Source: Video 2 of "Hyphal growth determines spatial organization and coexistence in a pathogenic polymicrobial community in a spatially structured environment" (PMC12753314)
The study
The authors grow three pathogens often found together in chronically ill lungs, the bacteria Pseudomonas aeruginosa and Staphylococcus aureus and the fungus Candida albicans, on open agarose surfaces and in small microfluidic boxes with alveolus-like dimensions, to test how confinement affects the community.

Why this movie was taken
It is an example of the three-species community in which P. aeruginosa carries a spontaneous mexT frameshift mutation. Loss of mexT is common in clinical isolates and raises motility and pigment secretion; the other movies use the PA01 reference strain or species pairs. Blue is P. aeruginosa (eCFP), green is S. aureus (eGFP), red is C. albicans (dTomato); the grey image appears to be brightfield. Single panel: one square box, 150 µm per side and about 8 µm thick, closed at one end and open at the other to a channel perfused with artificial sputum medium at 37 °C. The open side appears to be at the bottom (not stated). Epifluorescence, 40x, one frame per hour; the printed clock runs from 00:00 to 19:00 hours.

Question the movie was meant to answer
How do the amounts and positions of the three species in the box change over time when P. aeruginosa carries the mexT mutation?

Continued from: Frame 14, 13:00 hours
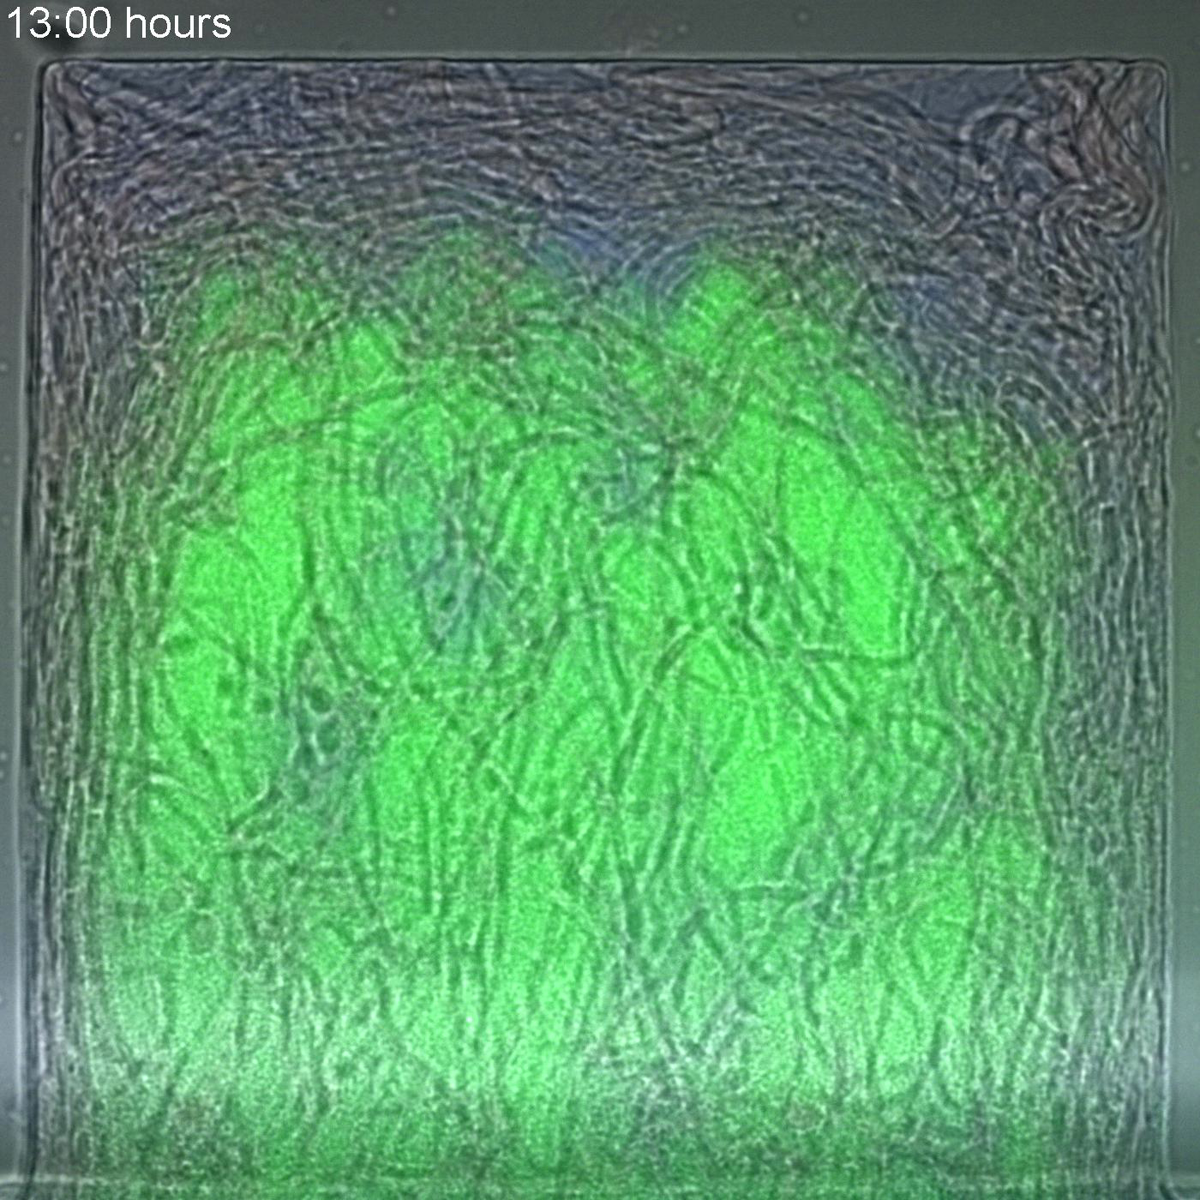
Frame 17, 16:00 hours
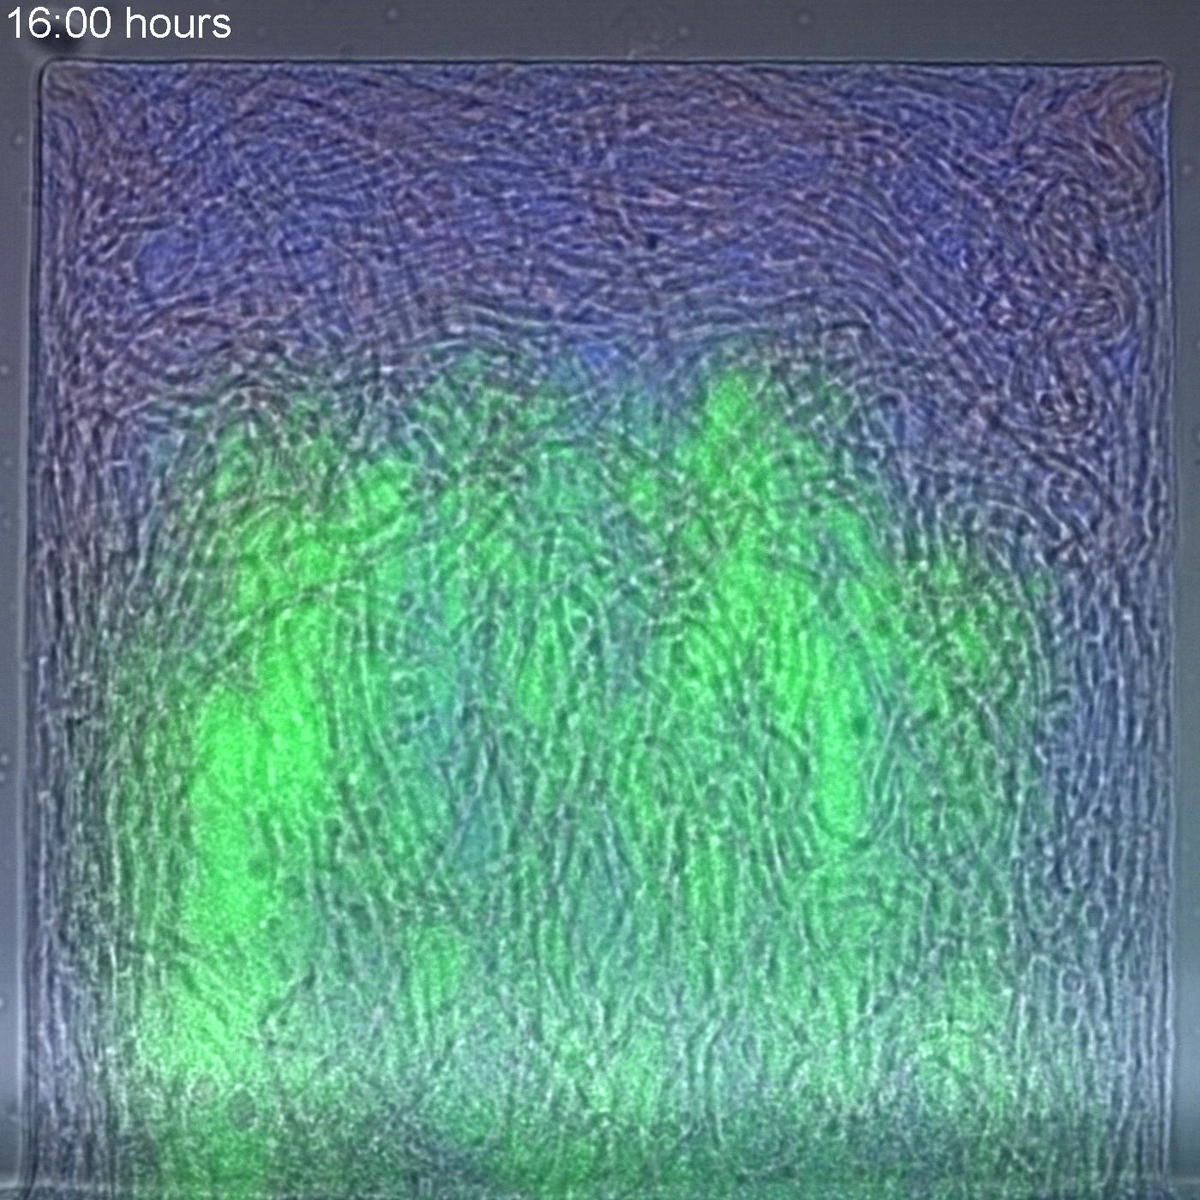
P. aeruginosa is now the rising partner, gaining through the whole box while S. aureus loses ground. Its eCFP roughly triples in three hours in the hyphal rim, and it climbs by a similar amount in the centre and outer flanks of the staphylococcal mass, where the merged signal hides it. Granular patches and streaks drawn out along the flow suggest rods multiplying among hyphae and cocci. Signal outside the walls also rises, by about a third as much beyond the closed wall and more beside the side walls, so scattered light, pyoverdine or display scaling inflates the increase. The least eCFP gain lies in the brightest eGFP strip, so bleed-through from S. aureus does not explain it.

The outflow continues and stretches the mass: the staphylococcal inner edge retreats another 15–20 µm over most of its width, farther on the flanks, while P. aeruginosa pockets deeper in the mass move about 25 µm toward the channel. Speed still increases from the rim toward the mouth, so growth occurs within the mass as well as behind it.

eGFP now dims through the centre and mouth, where hyphae multiply and eCFP mixes in, so S. aureus is being diluted as well as displaced. Reduced coccal growth or lysis by the mutant's exoproducts becomes plausible, but bright lateral strips persist, arguing against uniform killing.

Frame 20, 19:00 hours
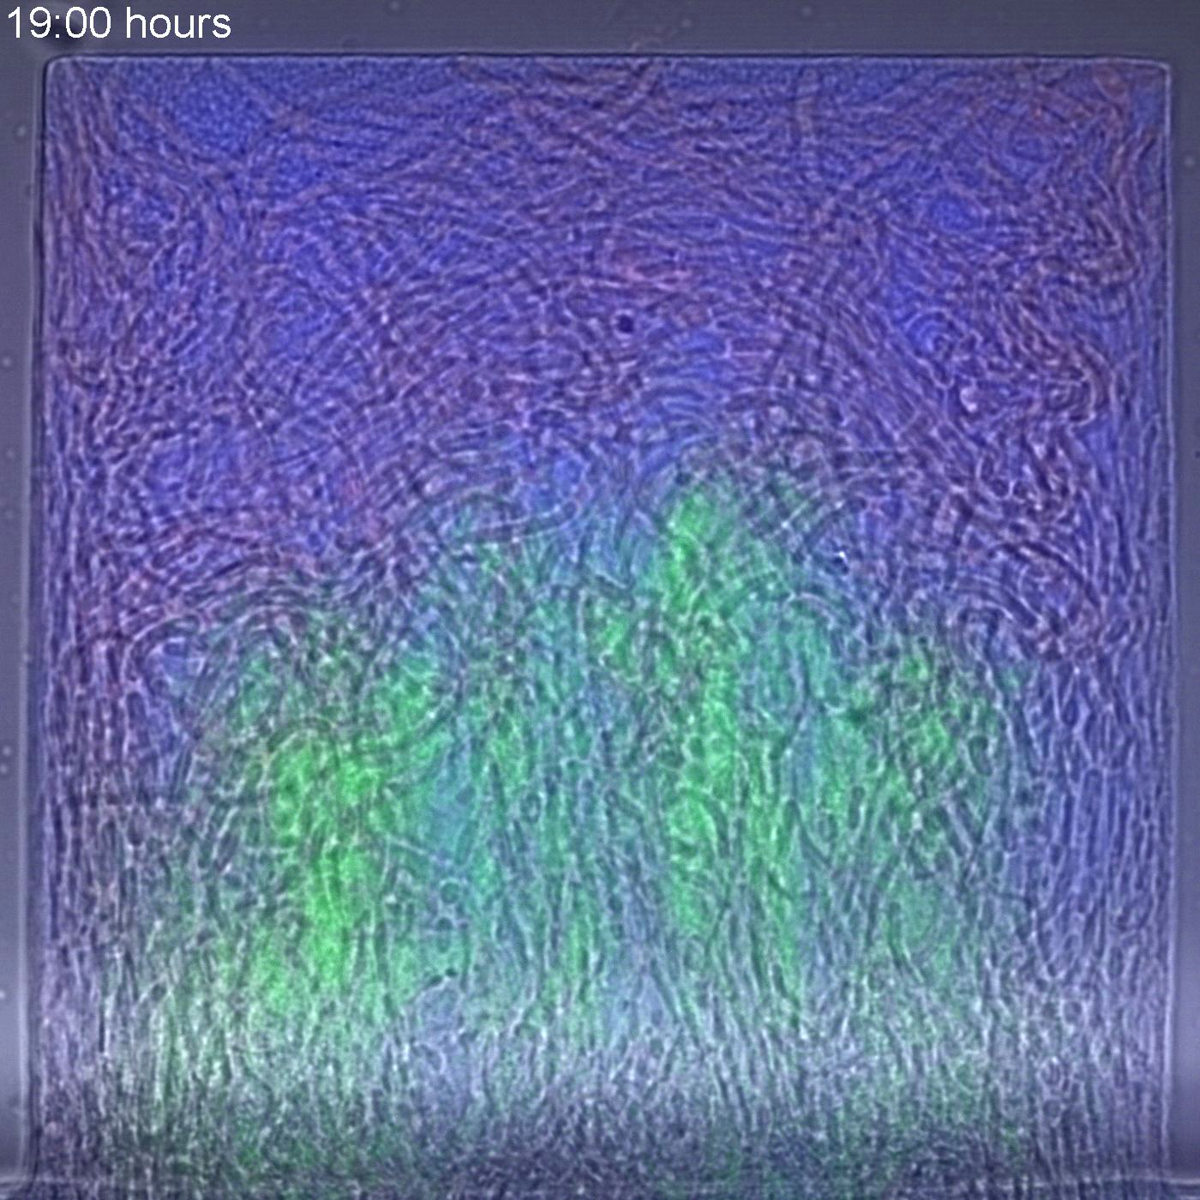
The closed-end partnership of P. aeruginosa and C. albicans now holds more than half of the box and is pushing S. aureus out. The flow continues: a speck within the hyphal rim drifts about 11 µm toward the channel in three hours, while P. aeruginosa pockets nearer the mouth move roughly 20–30 µm, again suggesting growth along the whole column. The staphylococcal edge retreats about 15–25 µm over most of its width and about 30 µm on one flank, where hyphae also squeeze the bright strip inward from the side wall. At several points the edge recedes faster than the adjacent hyphae move, so some of the retreat is loss of eGFP rather than transport.

P. aeruginosa eCFP strengthens in the rim, along both side walls and in streaks through the remaining staphylococcal mass, and granular patches part the hyphae near the closed wall, probably rods multiplying between filaments. Signal outside the walls keeps rising at roughly half the pace, so pyoverdine, scattered light or display scaling contributes.

S. aureus eGFP fades even in its last strip, and it falls by about a quarter to nearly half within patches followed as they move, weakening the 16:00 argument against broad inhibition. Hyphal dilution, slower growth, low oxygen limiting GFP maturation, or mutant exoproducts could contribute, but lysis is not visible. By 19:00 S. aureus is reduced but not eliminated.

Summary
The box works like a growth-driven conveyor: cells dividing behind others push them out through the only opening, so holding the closed end eventually matters more than early abundance. From sparse founders at 00:00, C. albicans germinates within an hour and forms a hyphal scaffold. S. aureus clusters on it near the open corners by 03:00, also seeds the closed wall at 04:00, and fills almost the whole interior by 10:00. P. aeruginosa multiplies as free rods, thins by 04:00 and persists near the closed wall, where hyphae accumulate into a rim. Outflow is measurable from 08:00–10:00 and reaches about 10 µm per hour near the mouth at 10:00–13:00. The staphylococcal edge, across the middle of the box, moves from roughly 15 µm off the closed wall at 10:00 to about 25 µm at 13:00 and 60–80 µm at 19:00. Hyphae also multiply within the mass, while eCFP rises strongly after 13:00 throughout the box and eGFP fades. Displacement is visible; chemical inhibition by the mutant remains possible but unproven.

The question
The lead changes hands. S. aureus rises from scattered cells to dominance at 08:00–10:00, then retreats toward the mouth and dims, occupying a patchy outer-central region at 19:00. C. albicans grows from about twenty yeasts to a network, densest along the closed and side walls, then throughout. P. aeruginosa starts as dozens of scattered founders or more, is mostly wall-confined at 06:00–10:00, then dominates the inner half and side walls by 19:00, with streaks through the staphylococcal mass. Frames 06:00, 10:00, 13:00 and 19:00 show this clearly for position. Amounts are answered only partly: signal outside the walls rises about half as much as eCFP in the rim, dTomato is faint, and widefield signals mix depth. The companion three-species box with the other P. aeruginosa strain (SI Video 1) fits a mexT effect: its eCFP stays in narrow streaks near one side wall and the mouth up to 23:00, with S. aureus still present. But founders and display scales differ, these are single boxes, and 19:00 is not an endpoint here.

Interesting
1. P. aeruginosa and C. albicans expand from the end presumably poorest in oxygen. Both may tolerate low oxygen, or S. aureus may leave usable substrates or fermentation products there. The expansion is clear, the cause a guess. Oxygen sensors, nitrate changes and single-species boxes would test it.

2. Hyphae and P. aeruginosa may both act as the piston. Here the hyphal rim thickens by 10:00, before eCFP becomes strong, and one bundle buckles at 13:00. Yet the companion boxes show that hyphae are not required: without C. albicans (SI Video 4), the mutant expands from the walls and clears nearly all eGFP from the box between 06:00 and 08:00, leaving a few compact clusters. With C. albicans but no P. aeruginosa (SI Video 5), S. aureus still holds much of its territory at 19:00. Hyphae may therefore build the rim and slow the mutant as much as help it. Confidence is low, because founder numbers differ. Matched inocula, hypha-defective C. albicans and bead-tracked flow would test it.

3. S. aureus loses eGFP within territory it still holds, after hours of bright coexistence, and even in patches followed as they flow. Bright eGFP persisting to 19:00 in the box without P. aeruginosa (SI Video 5) makes a contribution from the mutant more plausible, but dilution by hyphae and rods or oxygen-limited GFP maturation could look the same. Confidence in inhibition is low to moderate. Use viability dyes, an oxygen-independent reporter, and mexT mutants lacking lasR, pqs or pyoverdine genes, with the parental strain as control.

